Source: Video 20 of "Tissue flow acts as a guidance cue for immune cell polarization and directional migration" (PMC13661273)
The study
The authors culture pieces of Xenopus laevis embryo, the anterior ventral blood island (aVBI), and film how embryonic myeloid (EM) cells, the first immune cells of the embryo, move relative to the ectoderm around them.

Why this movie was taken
To track both cell populations in the same explants. Explants from stage-18 embryos, with ectoderm on top and the mesoderm that gives rise to EM cells at the centre, were plated on normal fibronectin (top row; standard coating 10 µg/ml) or diluted fibronectin (bottom row; about 0.5–0.6 µg/ml). Left: fluorescence, apparently ectodermal nuclei in blue (probably H2B-mCherry) and dextran-labelled EM cells in orange; coloured lines are cell tracks, apparently the manual EM-cell tracks. Right: apparently the matching computer detection of ectodermal nuclei (StarDist/TrackMate); the meaning of its colours is not stated. The clock runs from 0 to 1200 min over 241 frames, about 5 min apart. Scale bars 50 µm.

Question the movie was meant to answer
How do the paths of EM cells compare with the movement of nearby ectodermal cells, on each fibronectin coating?

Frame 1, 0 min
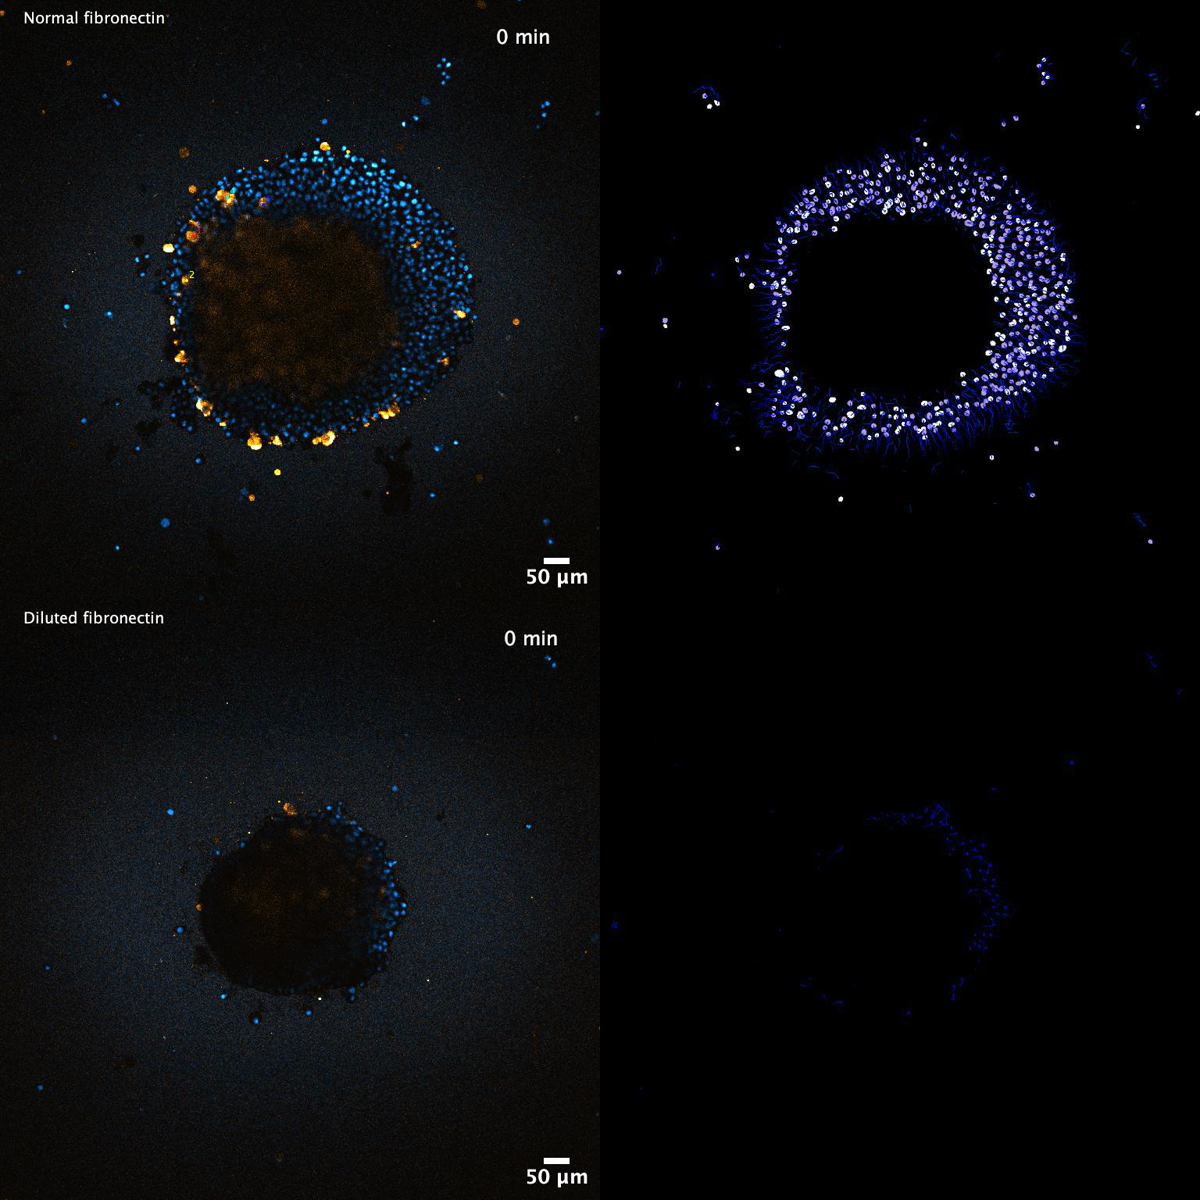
Each explant pairs an ectodermal sheet with the mesoderm that makes embryonic myeloid (EM) cells. In the embryo, these cells begin leaving the aVBI around stages 19–20, just after the stage at which these explants were cut, and spread before working blood vessels form [PMC13607135]. In other work, Xenopus blastula ectoderm binds fibronectin through integrin α5β1, although isolated cells spread and migrate on it only after mesoderm induction [PMC2871791]. Whether this older ectoderm uses the same grip is a guess, but coating density should influence how far it can advance. The experiment asks whether EM cells follow their own paths or share the motion of that sheet.

On normal fibronectin the ectoderm has already attached and begun spreading. Its H2B-marked nuclei form a many-cell-wide collar, broader on one side, around a thick, opaque core that probably holds yolk-rich tissue and unreleased mesoderm. Dextran-labelled cells already sit singly or in small clumps, many at the outer margin of the collar. They may be early EM cells, but at this stage they could also be labelled tissue left at the cut edge.

On diluted fibronectin the explant remains compact, with a thin, one-sided fringe of nuclei and only a few labelled cells visible at its edge. Weaker adhesion probably explains this, though differences in explant size or attachment could contribute. Tracks have barely begun, so this frame shows where the cells are but not yet how they move.

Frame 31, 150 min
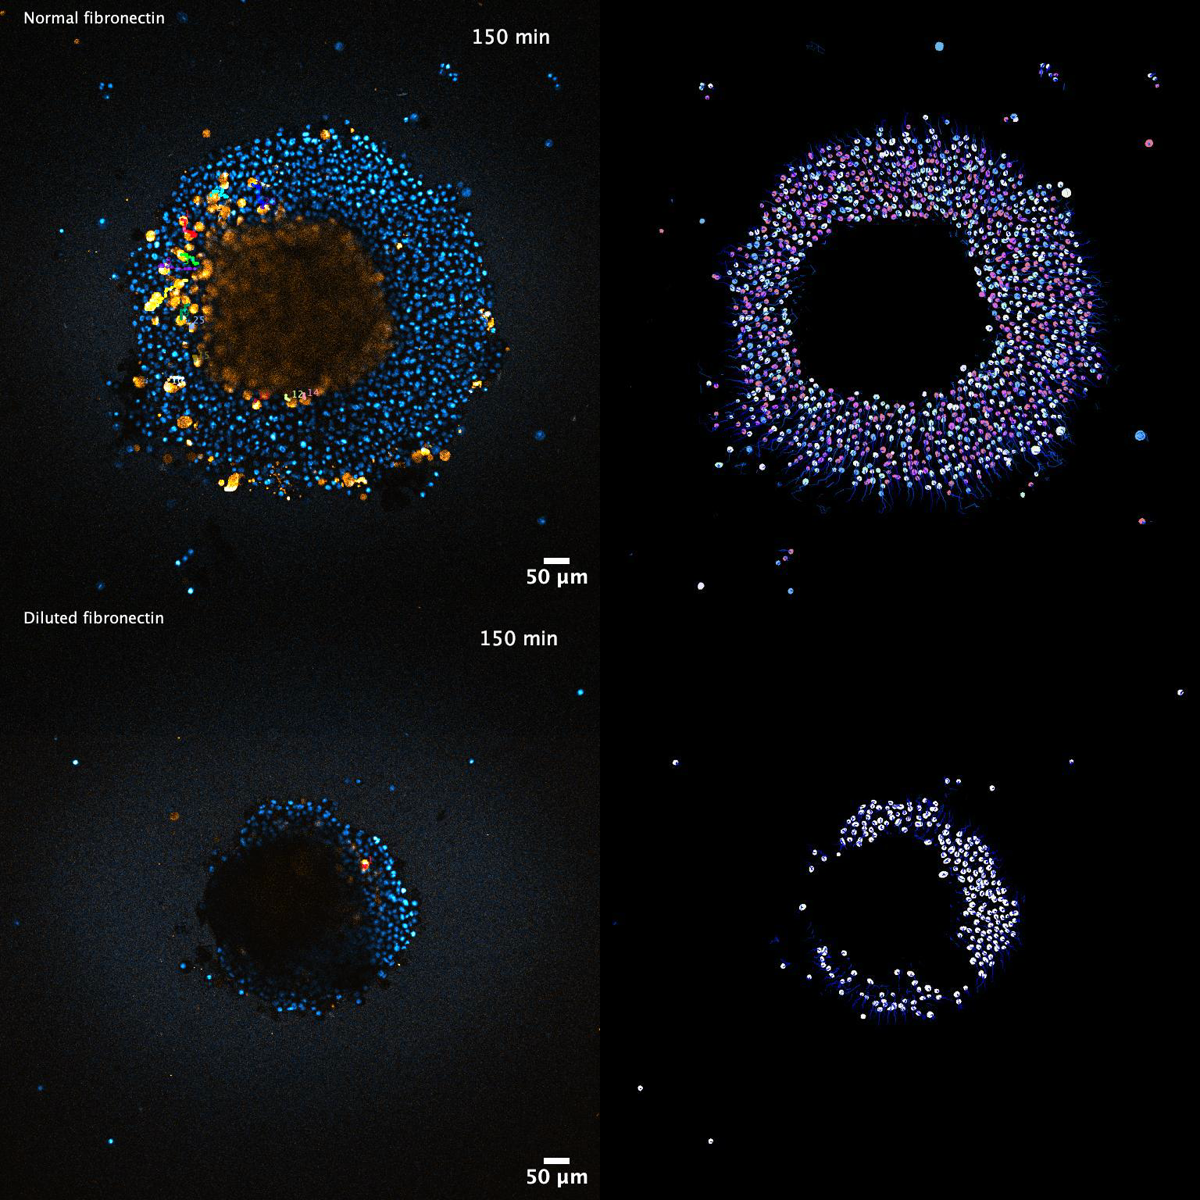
On normal fibronectin the ectoderm spreads steadily in all directions while EM cells begin to disperse within it. The sheet's margin advances roughly 40–95 µm, least along its already broad side, so the collar becomes more even. Many more nuclei are now visible as the core shrinks slightly, probably because tissue flattens out of the thick core; division may add some.

EM cells appear in growing numbers along one flank of the core, where clumps loosen into scattered cells behind the ectodermal front, and a few appear at its opposite border. Their tracks are still short. Labelled cells at the far margin instead stay near the advancing edge, as expected if the sheet carries them, though active migration at the same pace would look similar. Around the lower margin, clumps shed small labelled fragments from about 75 min, so some of these cells are probably damaged or dying rather than dispersing.

On diluted fibronectin the ectoderm does attach, and nuclei now appear along more of the core's border, but its margin gains at most about 35 µm and one side stays almost bare. Only one conspicuous EM cell is tracked, within the fringe, so its motion cannot yet be compared reliably with its neighbours'.

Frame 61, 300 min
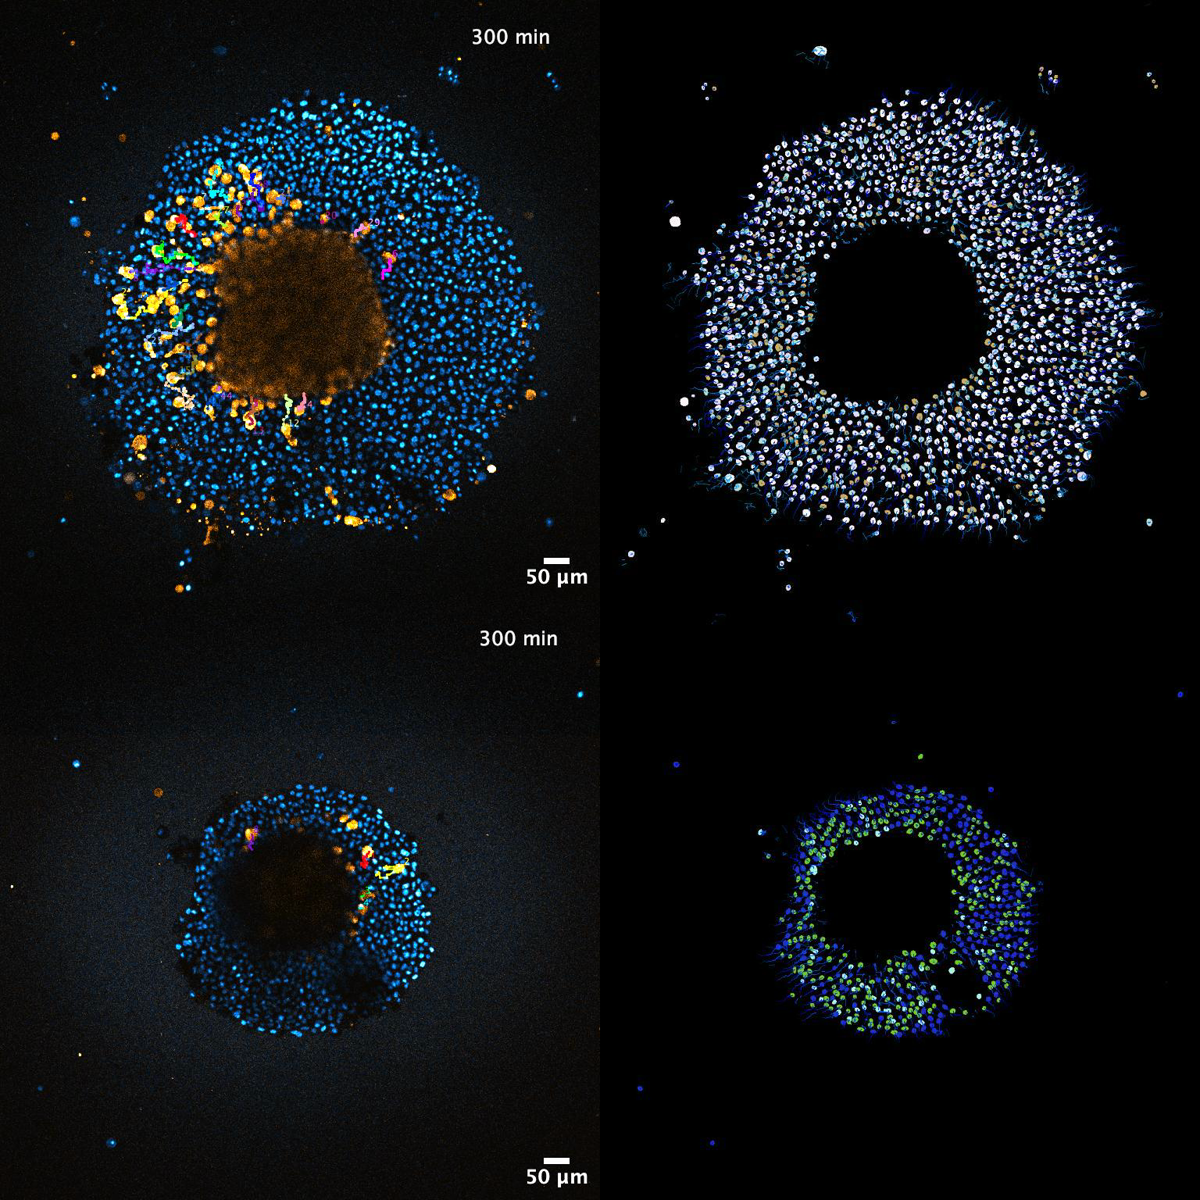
On normal fibronectin, EM cells are now moving through the ectodermal territory on their own paths. Along the flank where they emerged, the clumps open into a band of single cells whose tracks bend, zigzag and cross, while the sheet gains another 50–90 µm. The short lines on ectodermal nuclei run ahead of them and show the path each will take next; most point outward. Over this interval EM cells cover about 22 µm/h where the ectoderm beside them flows at about 14 µm/h. About two-thirds of their half-hour steps lie within 60° of that flow, twice the chance share, but nearly a fifth run backward against it. Passive carriage alone would not give neighbouring cells such different paths, so EM cells probably crawl actively, with sheet drift adding to their displacement.

More EM cells emerge around other borders of the core, suggesting staggered release. At the lower margin, one labelled cell stretches out just beyond the edge by about 250 min, so it probably grips the dish itself, while others still keep pace with the edge.

On diluted fibronectin the ectoderm gains roughly 25–65 µm and closes its bare side into a complete collar, so sparse ligand slows spreading without preventing it. Several EM cells now appear beside the core; one has a long, winding track toward the margin. Motility therefore persists here, although few cells are available to compare.

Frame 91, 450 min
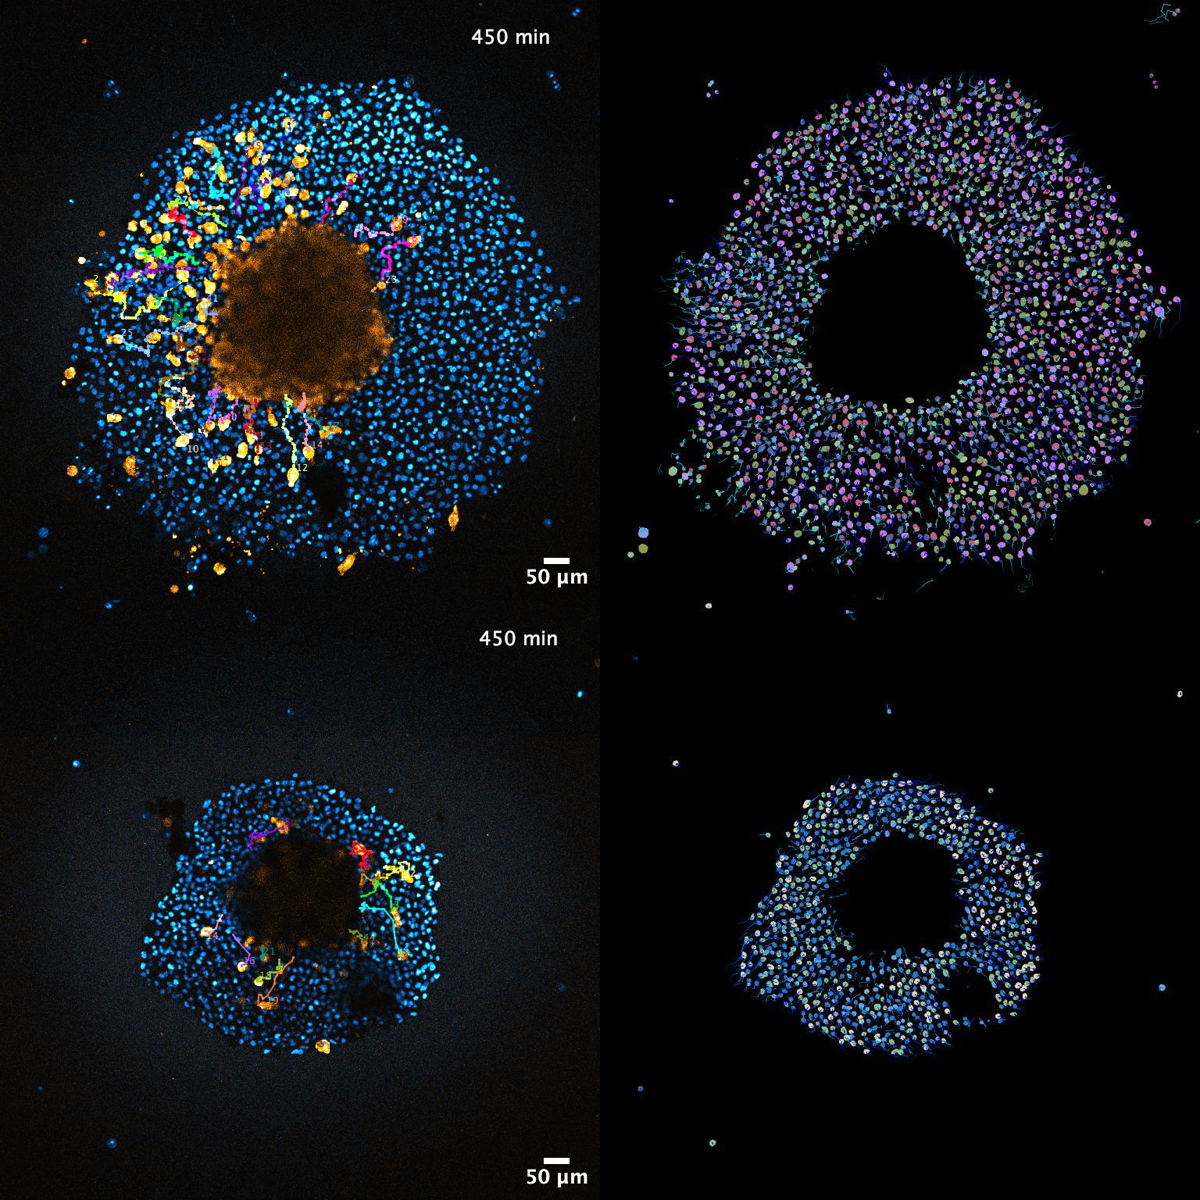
EM cells now disperse farther by steps of their own while the ectoderm spreads more slowly around them. On normal fibronectin the sheet gains mostly 25–65 µm and the core barely changes; the ectoderm's median outward flow falls from about 20 µm/h before 300 min to 12 µm/h. EM cells fan out into separate cells, and several reach the outer collar. Below the core, one cell advances about 70 µm farther outward, so drift may contribute. Elsewhere neighbouring EM tracks bend and cross, which argues for active crawling. The path lines drawn ahead of detected nuclei look longest and most jagged on the EM-rich flank, perhaps because detection mixes in EM cells there. The dark, nucleus-free patch below the core is not a hole in the ectoderm: the same opaque object lay outside the explant at the start, and the spreading sheet has reached and passed it.

On diluted fibronectin spreading becomes lopsided, from about 20 µm to 70 µm, but ectodermal flow, at about 10 µm/h, is now close to that on normal coating. More EM cells emerge, especially below the core. One travels roughly parallel to the core's border, across the ectoderm's outward direction, while others loop locally. This is stronger evidence that EM motility persists independently of sheet drift on sparse ligand.

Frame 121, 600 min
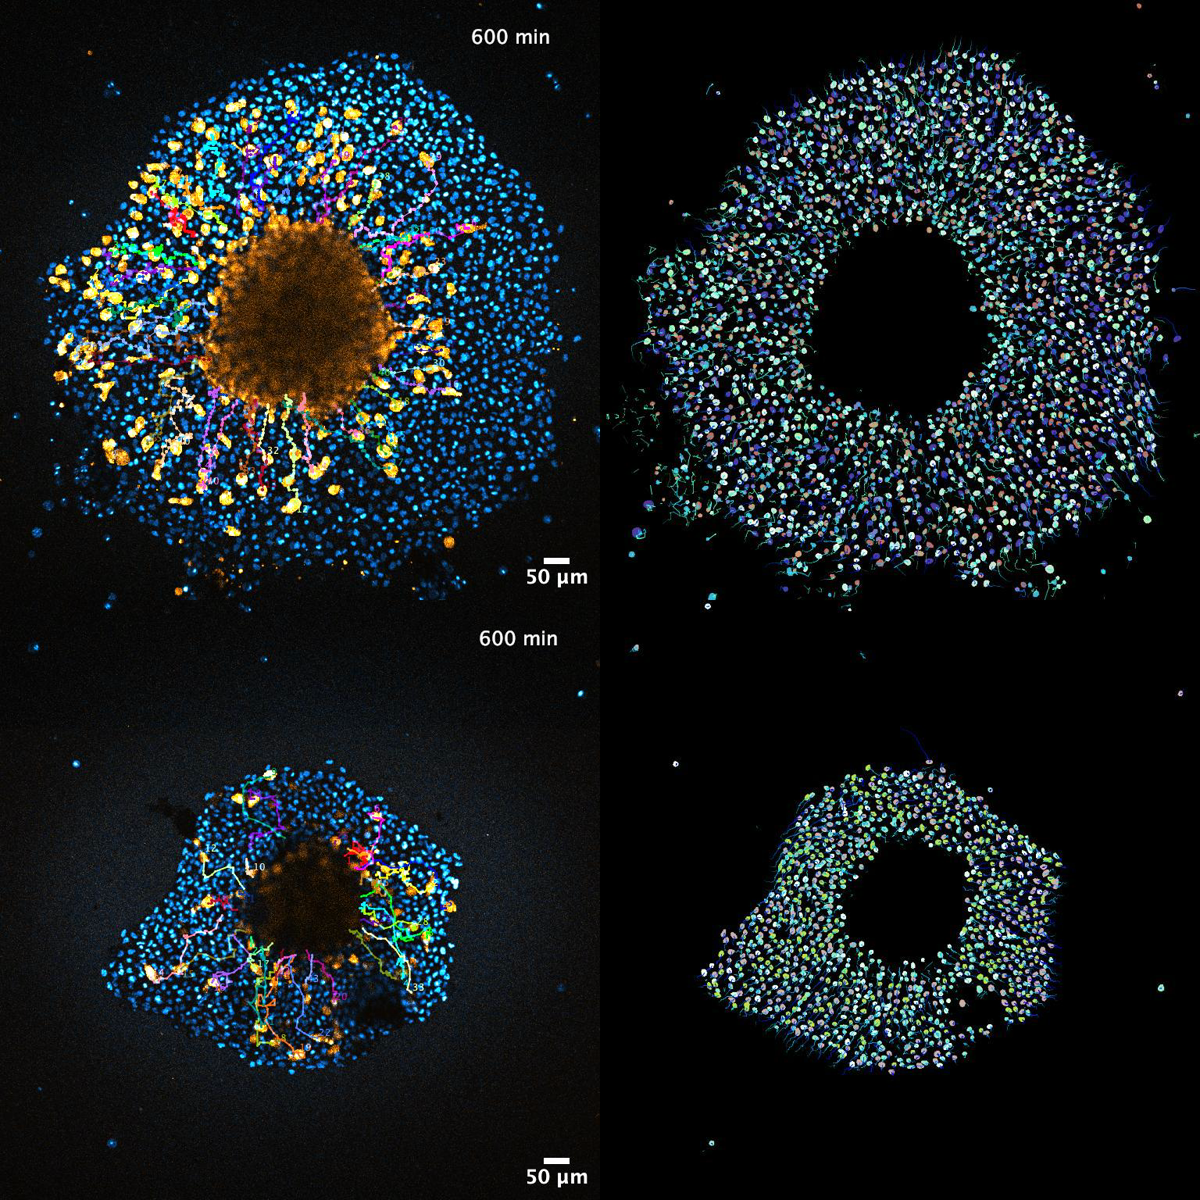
EM cells now leave the core around most of its border on both coatings, and many outpace the ectoderm. On normal fibronectin the flank opposite the first exit, almost bare before, sheds cells from about 525 min, supporting staggered release. One cell already out there travels roughly 100 µm farther, while the sheet's margin advances mostly 30–60 µm. Between 300 and 600 min EM cells step at about 29 µm/h through ectoderm flowing at about 12 µm/h, so most of their displacement is their own. Below the core many EM tracks run outward, parallel to sheet flow, so drift probably adds to their crawling. EM cells still rarely pass the ectodermal edge. The core does not shrink, so tissue flattening from it may have slowed.

On diluted fibronectin most of the margin gains 20–45 µm, but one corner extends about 70 µm and the flank beside it pulls slightly inward, perhaps because attachment is uneven. EM cells nevertheless cross much of the collar, with hooked and sideways tracks, so sparse ligand has not visibly slowed EM migration.

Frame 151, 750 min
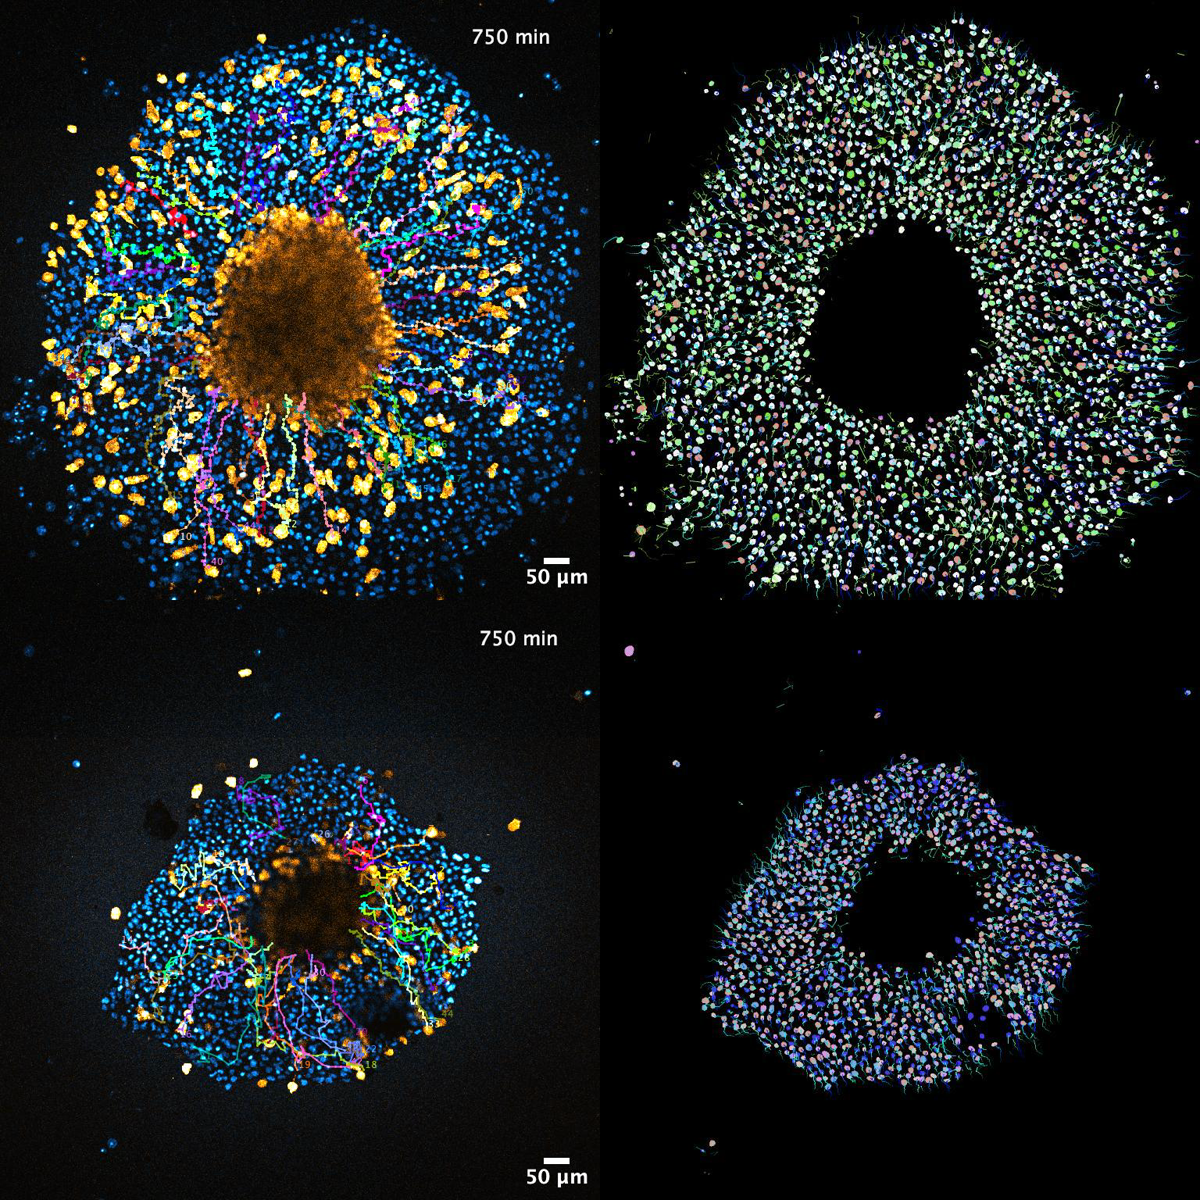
EM cells now outrun the ectoderm most clearly on the flank of late release. On normal fibronectin, those cells spread through collar that was almost empty of them, their front advancing about 120 µm while the sheet's edge there gains about 45 µm. Below the core, one tracked cell moves roughly 140 µm farther out. Drift therefore probably contributes only part of the displacement. EM cells become more evenly spaced around the core; mutual repulsion on contact, as between Drosophila hemocytes [PMC4398973], could help, but simple dispersal might suffice.

On diluted fibronectin, the ectoderm fills its indented flank by about 55 µm while the earlier protruding corner stalls, so the outline evens. EM tracks still curve sideways, some along the outer margin. The first EM cell leaves the sheet at about 640 min: a tracked cell walks through the collar, crosses the edge, then stretches and extends a small process outside. Several others follow across nearby edges, which is best explained by crawling. Not every labelled cell outside arrived that way. One appears about 160 µm out within a single 5-min step at 725 min, and another moves off about 100 µm in 35 min, far faster than EM cells move within the collar, so these two were probably loose and drifting.

